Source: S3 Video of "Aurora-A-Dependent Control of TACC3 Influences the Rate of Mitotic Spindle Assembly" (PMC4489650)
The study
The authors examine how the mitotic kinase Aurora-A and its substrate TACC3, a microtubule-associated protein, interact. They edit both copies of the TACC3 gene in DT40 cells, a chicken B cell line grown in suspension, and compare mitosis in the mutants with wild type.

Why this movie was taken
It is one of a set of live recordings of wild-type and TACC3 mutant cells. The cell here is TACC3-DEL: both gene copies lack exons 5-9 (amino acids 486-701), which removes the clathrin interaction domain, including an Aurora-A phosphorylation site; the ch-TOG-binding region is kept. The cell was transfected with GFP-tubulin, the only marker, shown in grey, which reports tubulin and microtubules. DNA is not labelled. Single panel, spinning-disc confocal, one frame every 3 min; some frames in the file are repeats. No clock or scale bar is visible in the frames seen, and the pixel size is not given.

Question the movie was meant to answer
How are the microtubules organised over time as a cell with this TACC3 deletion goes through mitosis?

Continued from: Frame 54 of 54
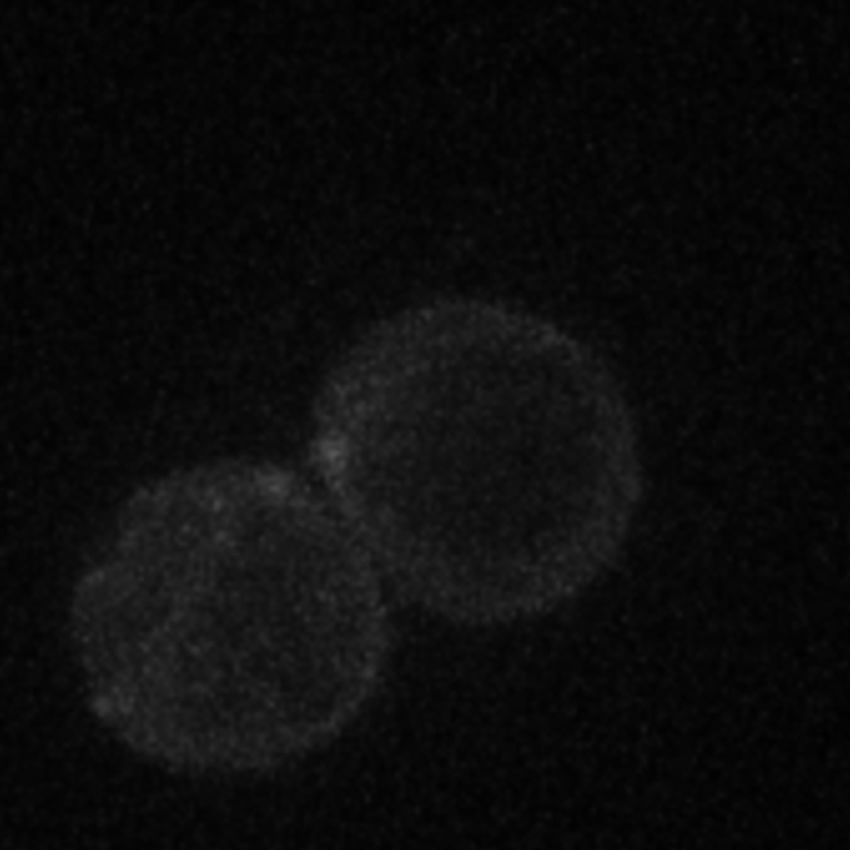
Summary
A dividing cell must gather its microtubules into two poles before separating its chromosomes. Times here count only distinct images, 3 min apart, because repeated frames pad the file. This TACC3-DEL cell began with two GFP-tubulin foci, probably separated centrosomes beside an intact nucleus (frame 1). Microtubules invaded the nuclear region between 6 and 9 min, implying envelope breakdown. By frame 14 (27 min) the array held three poles, which had spread apart. The third pole approached a neighbour (frame 21, 42 min) and joined it one time point later, probably through minus-end motors, though the joint pole stayed broad (frame 28, 57 min). Anaphase elongation appeared at frame 32 (66 min), 54–60 min after envelope breakdown. A single furrow formed by frame 34 (69 min) and closed to a bridge at 72 min, leaving two similar-sized daughters still joined at frame 39 (81 min). Both had rebuilt interphase-like arrays by frame 48 (99 min) and still touched at frame 54 (111 min).

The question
In this cell, microtubules pass from two foci to a disordered three-poled array, then to a roughly bipolar spindle with one poorly focused pole, and finally to polar caps, a midzone bundle and interphase arrays. The movie answers clearly for the broad sequence: frames 7–14 show the extra pole, 21–28 its apparent clustering, 32 anaphase, and 34–39 two-way cleavage. It answers only partly whether the deletion is responsible. The study's wild-type recording forms a two-poled spindle within about 6 min and enters anaphase about 24 min after envelope breakdown, while its other TACC3-DEL recording takes about an hour with a poorly organised but mostly two-poled spindle. That agrees with disordered spindles and delay in the mutant, but each is one cell in one optical plane, kinetochore fibres are not resolved here, and chromosome alignment and segregation remain unseen.

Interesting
1. The extra pole arose although only two foci were visible at the start, then merged with a neighbour. It could be a fragmented pole, as forms when Aurora-A is inactivated in human cells (PMC3226445), an acentrosomal pole, a detached centrosome, as in DT40 cells lacking HSET (PMC4802056), or a hidden extra one. I am moderately sure that it clustered, but unsure of its origin. Centrin and pericentrin markers with z-stacks would distinguish these, and inhibiting HSET or dynein would test the clustering.

2. Anaphase came about 21 min after the poles merged, while the joint pole was still ragged. Bipolarity may have allowed the checkpoint to be satisfied without well-focused poles. However, the other TACC3-DEL cell was just as late with mostly two poles, so the third pole may not be what caused the delay; confidence is low. Imaging Mad2 and DNA, and adding an Mps1 inhibitor during the three-poled stage, would test this.

3. Paired foci reappeared near the daughters' contact after the bridge was lost from view (frames 49–54). They could be bridge ends rotating into focus, or centrosomes near the bridge. The wild-type cell shows similar paired patches beside its bridge and parts about 42 min after anaphase, against at least 45 min of contact here, so a mutant defect or slow abscission is not evident. Centrin, a midbody marker such as MKLP1, and a membrane label in wild-type and mutant cells would decide.

